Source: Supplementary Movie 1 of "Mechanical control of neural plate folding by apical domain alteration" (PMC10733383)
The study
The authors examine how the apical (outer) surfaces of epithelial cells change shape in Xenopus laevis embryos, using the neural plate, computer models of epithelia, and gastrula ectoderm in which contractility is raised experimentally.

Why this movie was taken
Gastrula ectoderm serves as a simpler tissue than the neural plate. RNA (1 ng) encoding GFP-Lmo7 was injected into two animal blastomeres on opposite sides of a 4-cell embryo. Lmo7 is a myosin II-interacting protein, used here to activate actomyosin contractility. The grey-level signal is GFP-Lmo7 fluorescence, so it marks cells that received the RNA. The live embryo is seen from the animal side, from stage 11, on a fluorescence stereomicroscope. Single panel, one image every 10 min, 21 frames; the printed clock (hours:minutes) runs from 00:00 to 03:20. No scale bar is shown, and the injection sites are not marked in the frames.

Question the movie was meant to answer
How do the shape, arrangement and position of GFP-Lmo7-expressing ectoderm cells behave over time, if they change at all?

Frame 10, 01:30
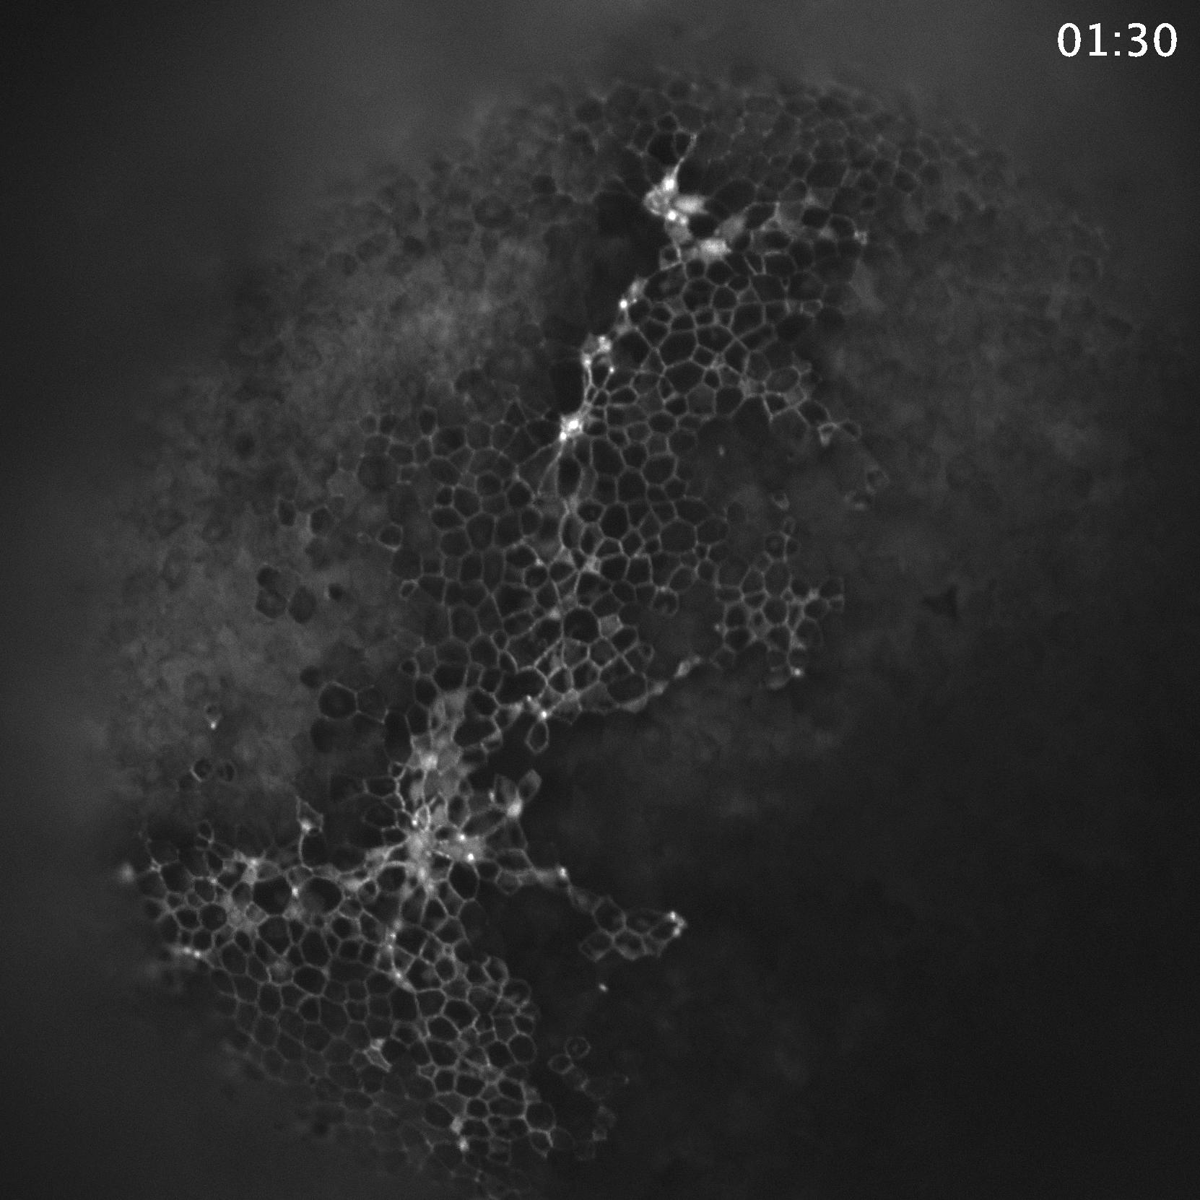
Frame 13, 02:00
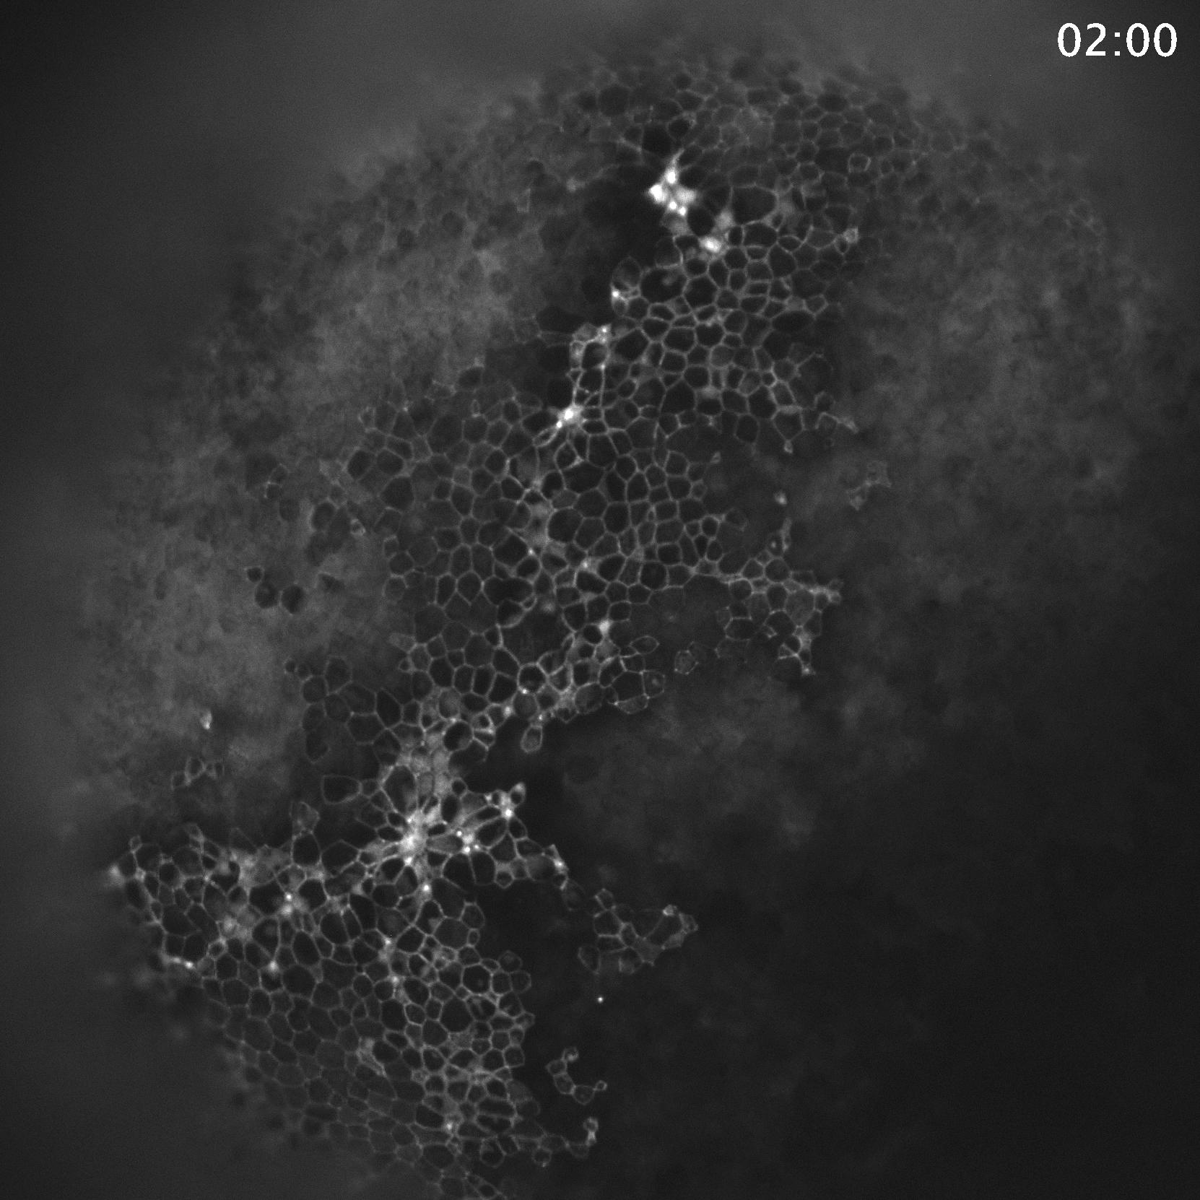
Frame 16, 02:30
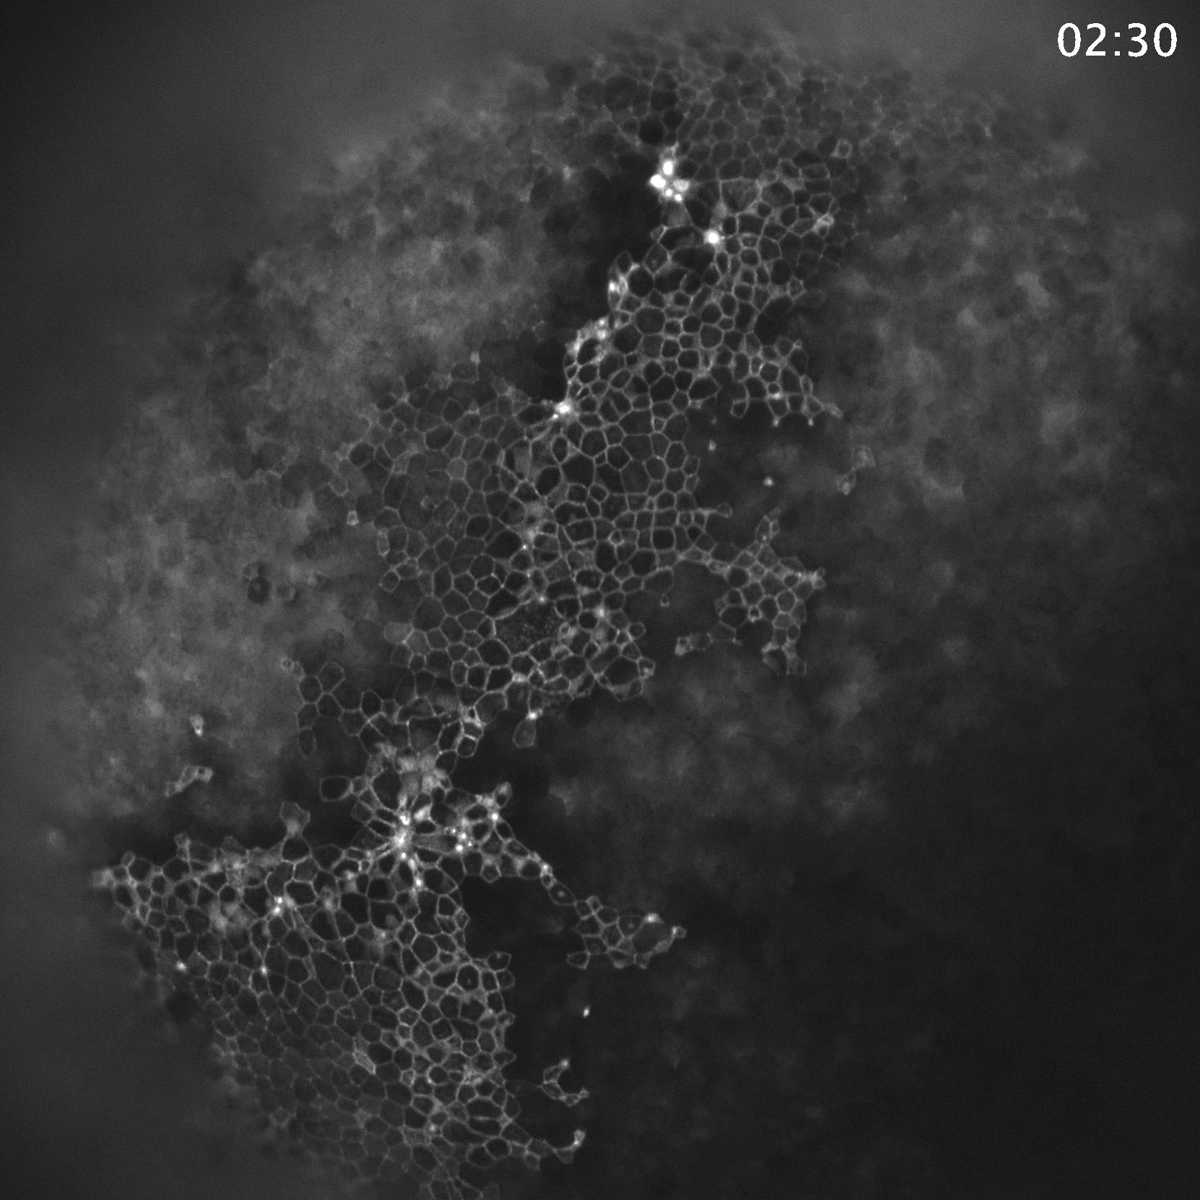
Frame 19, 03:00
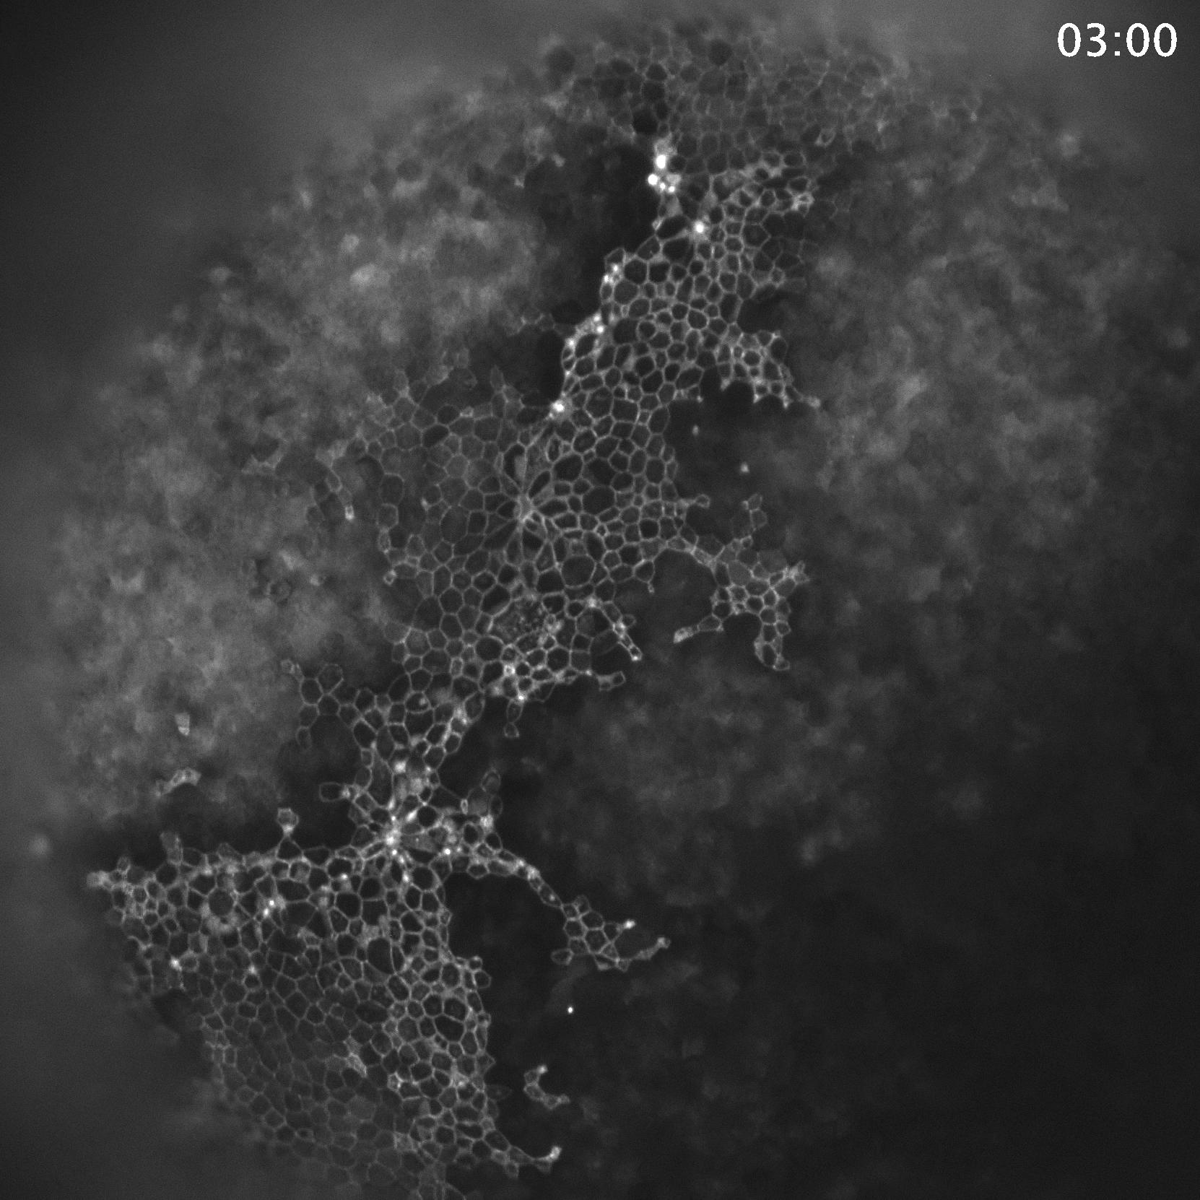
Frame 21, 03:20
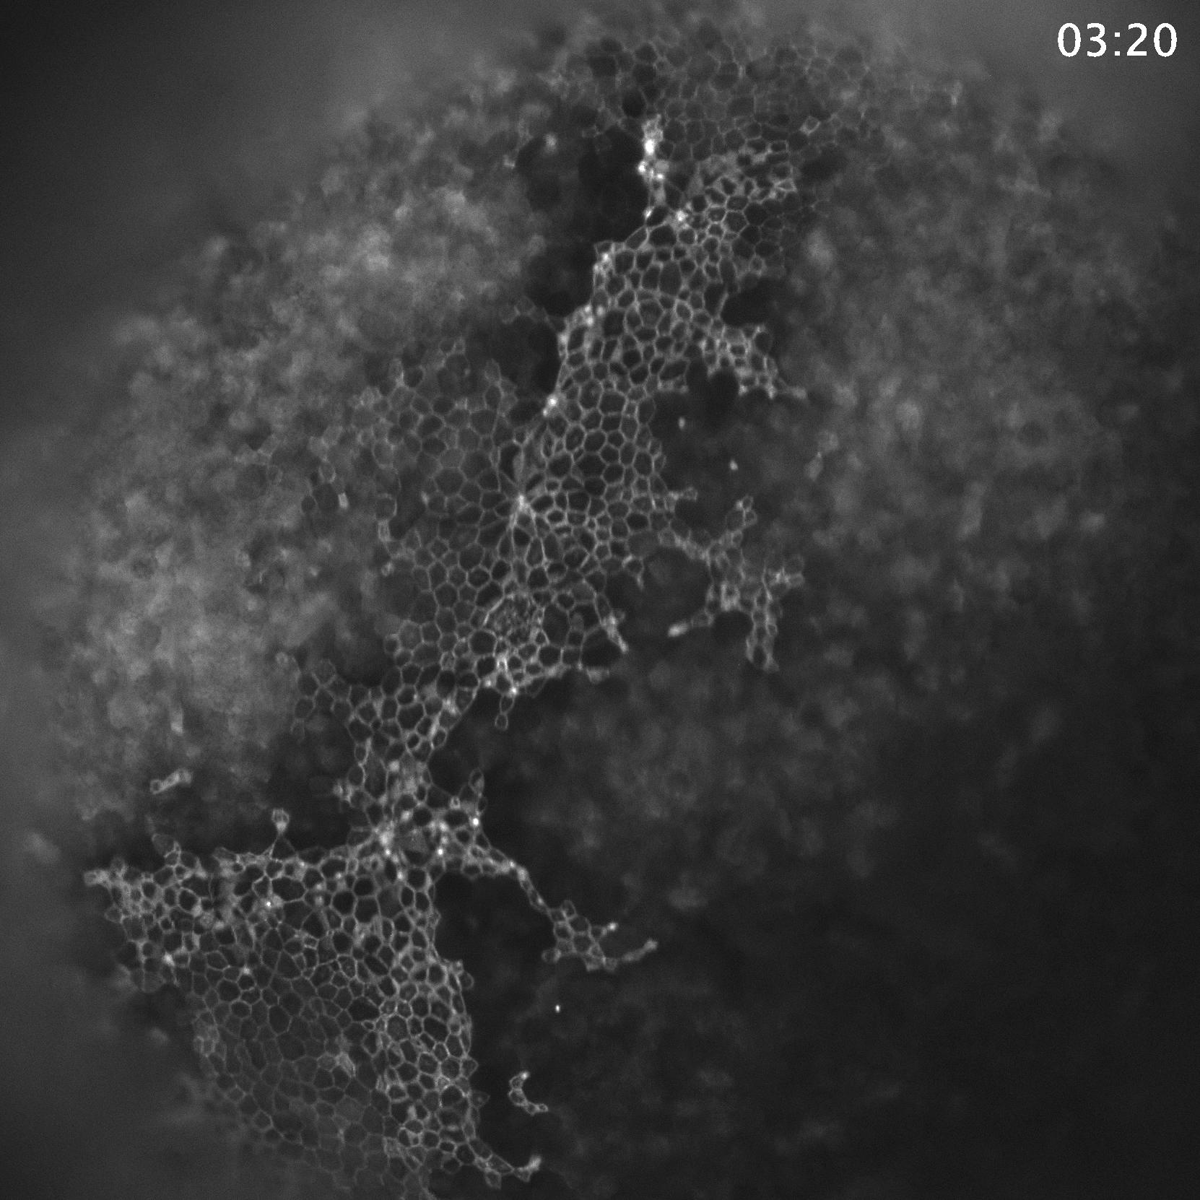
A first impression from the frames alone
Delayed, abrupt apical collapse: broad for over an hour, then star-shaped within about one frame interval. Seen: a diffusely labelled apex shrinks slowly until about 02:50, is a small star with converging neighbours at 03:00 and a point by 03:20. Inference: the change of rate suggests a threshold or instability (contractility exceeding neighbour resistance, or a stretched neighbour yielding) and not steady contraction. Ten-minute sampling hides any pulses, and identity across the apparent division is not certain.

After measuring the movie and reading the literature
Skin patch holds still, then suddenly caves in
In one frog embryo whose skin cells were made over-contractile, one small patch shrank slowly, held its size for about 30 minutes, and then within one 10-minute interval drew in its neighbours from all sides to form a star, while a dark cell-like area beside it disappeared; why it did so is not known.

What cannot be settled comes first: this is one event, at one site, in one embryo, sampled every 10 min, with no measure of tension, myosin or depth. Its cause is untested.

The kinetics are clear. In the middle of the GFP-Lmo7 band a broad, diffusely labelled cell pinches into two lobes at 01:20. The patch it leaves, outlined by hand, falls from 1594 px at 01:10 to 834 px at 02:20, stays at 846, 854 and 850 px to 02:50, then drops to 453, 300 and 154 px. The neighbours say the same without relying on that outline. Tissue within 100 px had no net inward residual flow above 0.2 px in the four intervals before; between 02:50 and 03:00 it moved in by about 7 px at 30-60 px from the centre, fading to under 1 px beyond 100 px. A polygon through six neighbours lost 39% of its area. Image correlation at the site fell from 0.95 to 0.51 while the rest of the sheet was unchanged. It is the strongest convergence among all 20 intervals. Drift and sharpness were ordinary.

Several results limit the reading. Of three star sites, only this one shows a hold followed by a one-interval collapse: the lower-left star converged steadily and the upper one over two intervals. Linked-cell tracking finds small inward motion, about 0.6 px, in two earlier intervals, and patch signal fell before the collapse. The hold is therefore near-static, not perfect. A dark triangular domain beside the patch disappears in the same interval, so a small group of apical profiles was lost, not clearly one cell. Focus softened just after the division, so which lobe made the star is open.

Two explanations stand level: yielding of a balanced contractile patch, and a cell leaving the surface with its neighbours closing the gap. A brief contraction surge is also possible. The first reader's threshold is thus one candidate, not a finding.

None of four other movies shows a confirmed repeat, but doses and geometries differ and the scans are incomplete; one isolated Lmo7 cell shrank gradually. The paper cites this movie for coordinated movement and a furrow; Fig. 4c,d contains the star without comment. The nearest known work opened is mechanical bistability in Drosophila mesoderm. What is new is the description of one local hold-then-collapse. Imaging every 10-30 s in depth would decide its cause.

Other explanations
1) One or more cells leave the outer surface (inward delamination or extrusion) and neighbours close the gap: 0.35, level with the leading explanation. For: the dark domain vanishes in the same interval; rosette geometry; falling patch signal beforehand could mean sinking. Against: no shed body seen; signal remains and rises at the centre after the event (28.0k to 45.8k, frames 18-21). Not testable without depth.
2) An active contraction surge (for example calcium- or Rho-driven): 0.2. For: speed, brightening afterwards. Against: no brightening before. A surge shorter than 10 min would be missed.
3) Focus change: 0.05. Against: stable sharpness, neighbours physically displaced. Focus did soften at 9->10.
4) Constant-rate constriction: 0.03. Against: area and flow series.
5) Star from a different, already small cell: 0.02 for the site; the centre is continuous with the patch. Which lobe is open.

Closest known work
PMC8896829 (opened, passages), the nearest found: Drosophila mesoderm is mechanically bistable; contractility is needed up to a transitional state, then folding continues without it. Same: a slow phase, then a fast transition. Differs: whole-tissue, tested by optogenetics and models, a normal programme. What is left as new here is only the description of one local hold-then-collapse in Lmo7-expressing frog ectoderm; bistability is not shown in it.
PMC10733383 (source, opened): same embryo, the star visible in Fig. 4c,d; reports constriction and stretched neighbours, not the time course of this event.
PMC10482390 (abstract opening only): extrusion of multiciliated cells from Xenopus skin, later stage.
PMC8460252 (abstract opening only): zebrafish surface cells delaminate by apical constriction.
PMC3839891, PMC12448316 (abstract openings only): induced ectopic apical constriction in Xenopus ectoderm.
From memory, untested: calcium-linked pulsed constriction in Xenopus neural plate.

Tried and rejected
Dense optical flow timed out after five intervals; the first block-matching run gave no output. Linked-cell tracking failed at the event (9 links). Single-cell watershed areas near the patch are unstable (R 382 to 724 px), so the triangular domain's 690 px is approximate. The dark spot inside the patch shrank from 476 to 108 px over frames 10-15, then read 192-230 px at 16-18, so a continuous closure is not supported. The second mosaic object merged two cells and was discarded. The idea that sudden collapse is the general way stars form here is rejected: 1 of 3 sites.

